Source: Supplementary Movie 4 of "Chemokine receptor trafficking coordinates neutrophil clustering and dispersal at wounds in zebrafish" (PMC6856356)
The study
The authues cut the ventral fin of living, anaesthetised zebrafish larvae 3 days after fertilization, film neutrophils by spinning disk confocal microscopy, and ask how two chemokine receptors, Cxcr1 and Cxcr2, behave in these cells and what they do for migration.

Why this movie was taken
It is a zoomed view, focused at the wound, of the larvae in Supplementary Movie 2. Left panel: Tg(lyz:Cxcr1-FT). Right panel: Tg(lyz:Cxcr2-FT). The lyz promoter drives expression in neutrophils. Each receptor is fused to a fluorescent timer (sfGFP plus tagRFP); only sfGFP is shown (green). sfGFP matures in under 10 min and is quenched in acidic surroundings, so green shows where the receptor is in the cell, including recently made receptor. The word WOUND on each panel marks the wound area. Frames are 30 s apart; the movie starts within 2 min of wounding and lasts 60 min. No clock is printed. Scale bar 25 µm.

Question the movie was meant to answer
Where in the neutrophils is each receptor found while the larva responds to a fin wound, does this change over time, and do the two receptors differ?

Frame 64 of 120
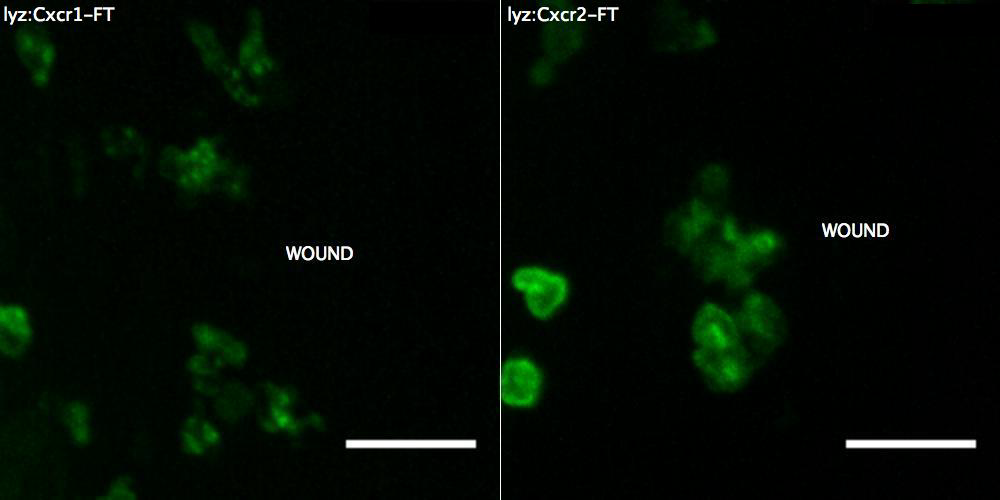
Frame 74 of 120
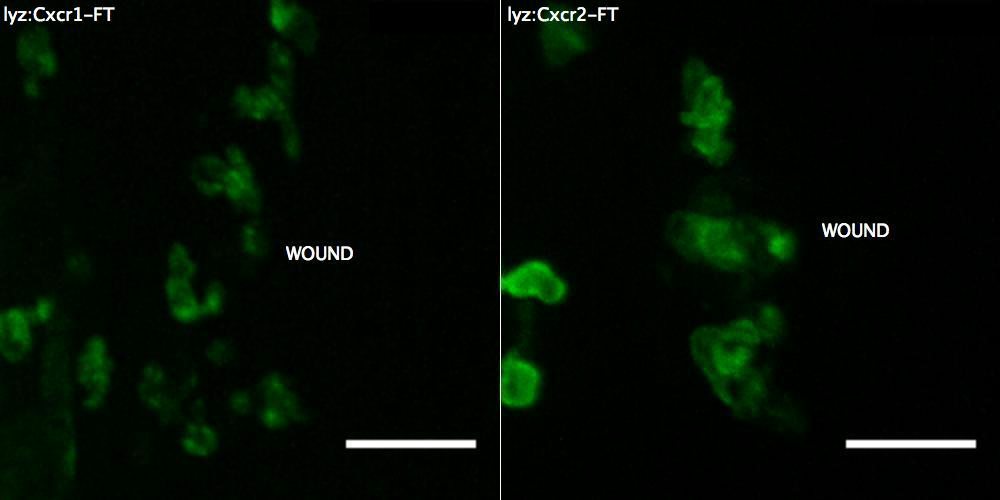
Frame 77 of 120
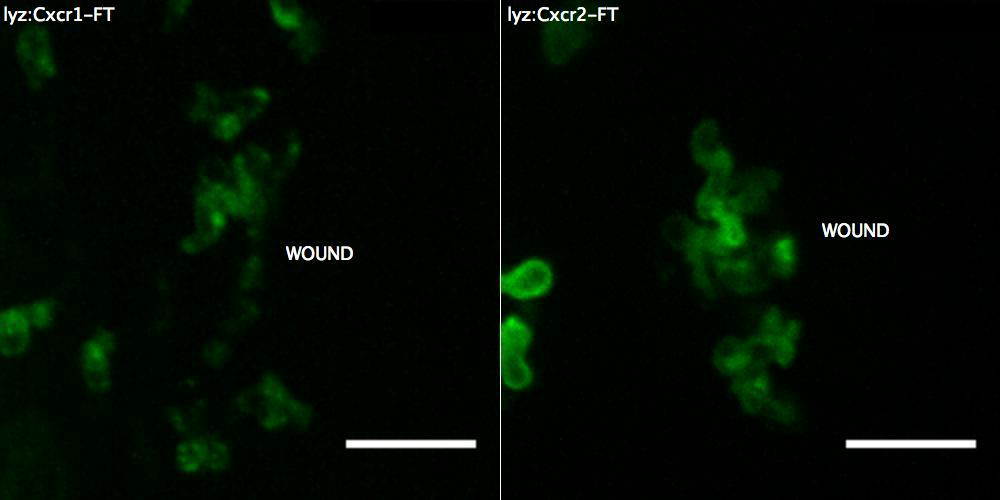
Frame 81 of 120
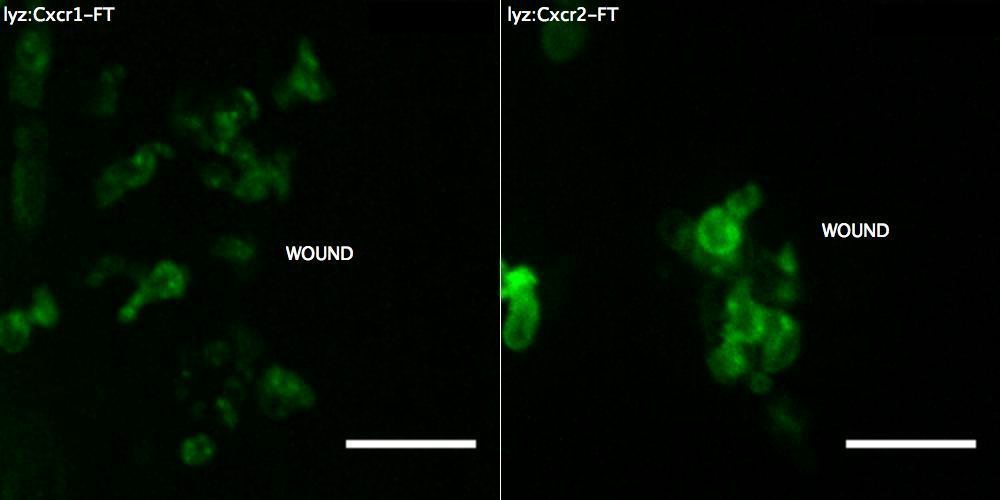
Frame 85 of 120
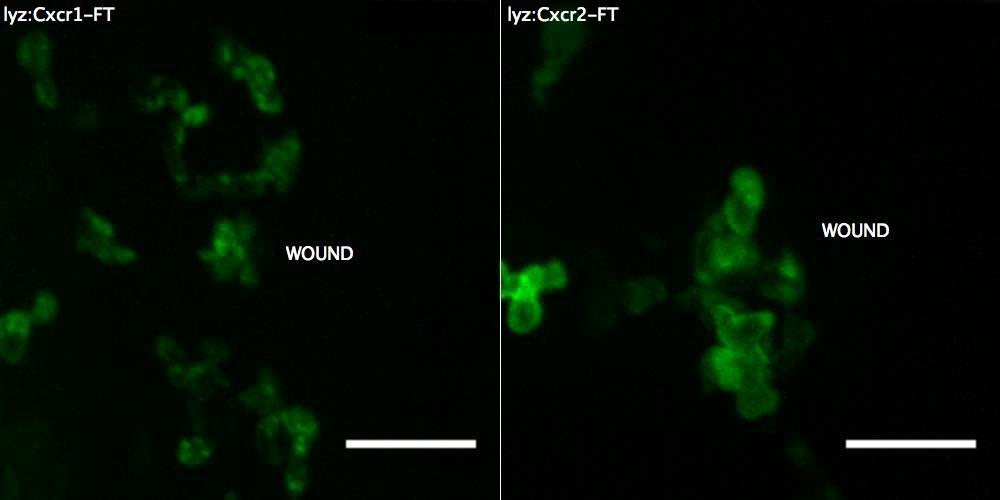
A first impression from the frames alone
The long-lived Cxcr2 bright spot may begin 15 minutes earlier, as a larger body at the wound-facing edge. The notes follow a slow bright spot from frame 95. The sheets show a bright lobe on the same wound-facing side at frames 62-72, a compact bright body there at 74-79, and a bright point near that place through 81-113, all within several µm. If this is one object, it persists about 20-25 minutes and shrinks from a lobe to a spot while the cluster regroups beside it. That resembles residual material from a cell (tip, detached fragment or dying remnant) more than a simple retraction tip. Known work on swarming links early neutrophil death to clustering, so a role as a local focus is possible. Continuity and role are inference.

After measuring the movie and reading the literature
A neutrophil lobe condenses into a lasting spot
In one zebrafish larva, a bright lobe on the edge of a wound cluster of neutrophils can be followed for about 26 minutes as it narrows into a 2-micrometre spot while cells move past; it could be a cell tip or a shed fragment, and nothing shows that it attracts cells.

This is one object in one larva, without a repeat. The tests that would name it (membrane marker, death dye, z-stacks) cannot be run on these movies.

Neutrophils at the wound in the Cxcr2 larva form a loose, changing cluster. The first reader suspected that a bright spot followed from frame 95 began earlier as a larger lobe on the wound-facing side. Viewing every frame from 60 on supports this. A lobe at frames 61-65 becomes a blade, then a compact body at 73-78, dims to the level of its neighbours at 79-87, and from 88 to 114 is a round spot 2.1-2.5 µm wide. The path lasts 26.5 minutes. In the dim stretch there is one candidate peak and almost no drift, so one object is the better reading, though an independent detector breaks the track there. The unbroken 13 minutes outlast every other moving strict-threshold spot in either panel.

"Shrinks" needs care. Area falls from 10-12 to about 4 µm², but total signal falls and then rises 1.5-2 times: condensation, not simple loss. At 90-93 it is the tip of a dim elongated cell; at 94-96 it hangs on a faint strand while bodies lie elsewhere. It never loses all contact. In two-colour Movie 2 its red is weaker than in 78 of 91 isolated cell-frames, but 13 are as weak, so a red-poor whole cell is not excluded. Intact neutrophils normally carry a red body (Fig. 1). I infer a membrane-rich tail knob, attached or recently pinched off, at about even odds. An internal compartment or a dying cell remains possible.

A role as a local focus is not supported. Inward flow to the spot is like that to points 5-10 µm away and is outward early, with an imprecise positive control. At 114-115 the spot loses over a third of its peak as a spot 8 µm away brightens, but that cell already had puncta.

Movie 10 gave no repeat: longest strict tracks are 3-5 frames where the same detector gives 27 here; an earlier chimera candidate did not survive re-masking. The paper does not describe the object in the text searched, Figs 1-5 or Supplementary Fig. 1; a Fig. 4b still has an unmarked separate green spot. Ejected dying neutrophils, swarm debris, detached uropods and migrasomes are known. This is a real, most likely continuous object, and a single further case of such behaviour.

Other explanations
(1) A neutral receptor-rich compartment inside one dim cell that stays at the edge while its body moves (about 20%). For: puncta occur in a neighbour at 103-113; signal rises. Against: it lies outside visible bodies at 94-96 and keeps its place as bodies change.
(2) Remnant of a dying neutrophil or ejected corpse (about 14%). For: place outside the cluster and time (frame 61 = 30 min into the movie) match dying neutrophils ejected 20-60 min after wounding in PMC7372224. Against: weak red (though 13 of 91 cell-frames are as weak), no burst or balloon, no decay; no death dye.
(3) Two objects: the lobe of 61-79 disperses and a new spot forms at 87-88 (about 10%). For: strict track gap, 2.5 µm step. Against: one candidate peak, no drift.
(4) Overlap of thin cells in a projection (about 6%). Against: stable round 2.2 µm shape, 7x isolation at 94-96.
(5) Local focus for the cluster: not supported, and tested only weakly. Inward flow at 95-114 is 1.27±0.78 µm/min at the spot against 0.19-1.28 at points shifted ±5-10 µm; at 61-79 it is outward (-1.25). The positive control returned 1.0-3.4 for an imposed 2 µm/min, so a modest effect is not excluded. Fluorescence at 2.5-8 µm rises from 11 (frame 96) to 58 (frame 108), which one regrouping event also explains.

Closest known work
Nearest: PMC7372224 (opened), same laboratory's field: dying neutrophils eject themselves from zebrafish wound clusters 20-60 min after wounding. Same: place and time. Differs: whole cells shown with a death dye.
PMC8298094 (opened): pioneer neutrophils in zebrafish fin swarms release balloons larger than a cell and smaller debris. Same: fin wound, debris beside a cluster. Differs: violent release, PI-positive, not seen here.
PMC7806483 (opened): elongated neutrophil uropods detach and leave trails. Same: retained tail end. Differs: in vitro, receptor not followed.
PMC11251984 (opened): neutrophil migrasomes on retraction fibres in mouse vessels. Same: vesicle on a thin strand. Differs: blood, markers identified.
PMC10431918 (abstract only): impaired uropod detachment.
Left as new: only that one Cxcr2-rich, red-poor object of 2 µm is followed at a zebrafish wound edge.

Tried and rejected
Focus test by optical flow with shifted control points: no excess at the spot; positive control imprecise. Inert shrinking remnant: rejected as stated, since signal rises after 86. Complete detachment: not shown. Drift and label artefacts: drift at most 0.4 Movie 2 px at 84-91; spot lies off the WOUND label. First Movie 10 detection was contaminated by captions and sensitive to brightness scaling; replaced by a check, which removes the chimera case as a repeat. Greedy tracking always returns a path, so an independent detector and competing-peak list were used.

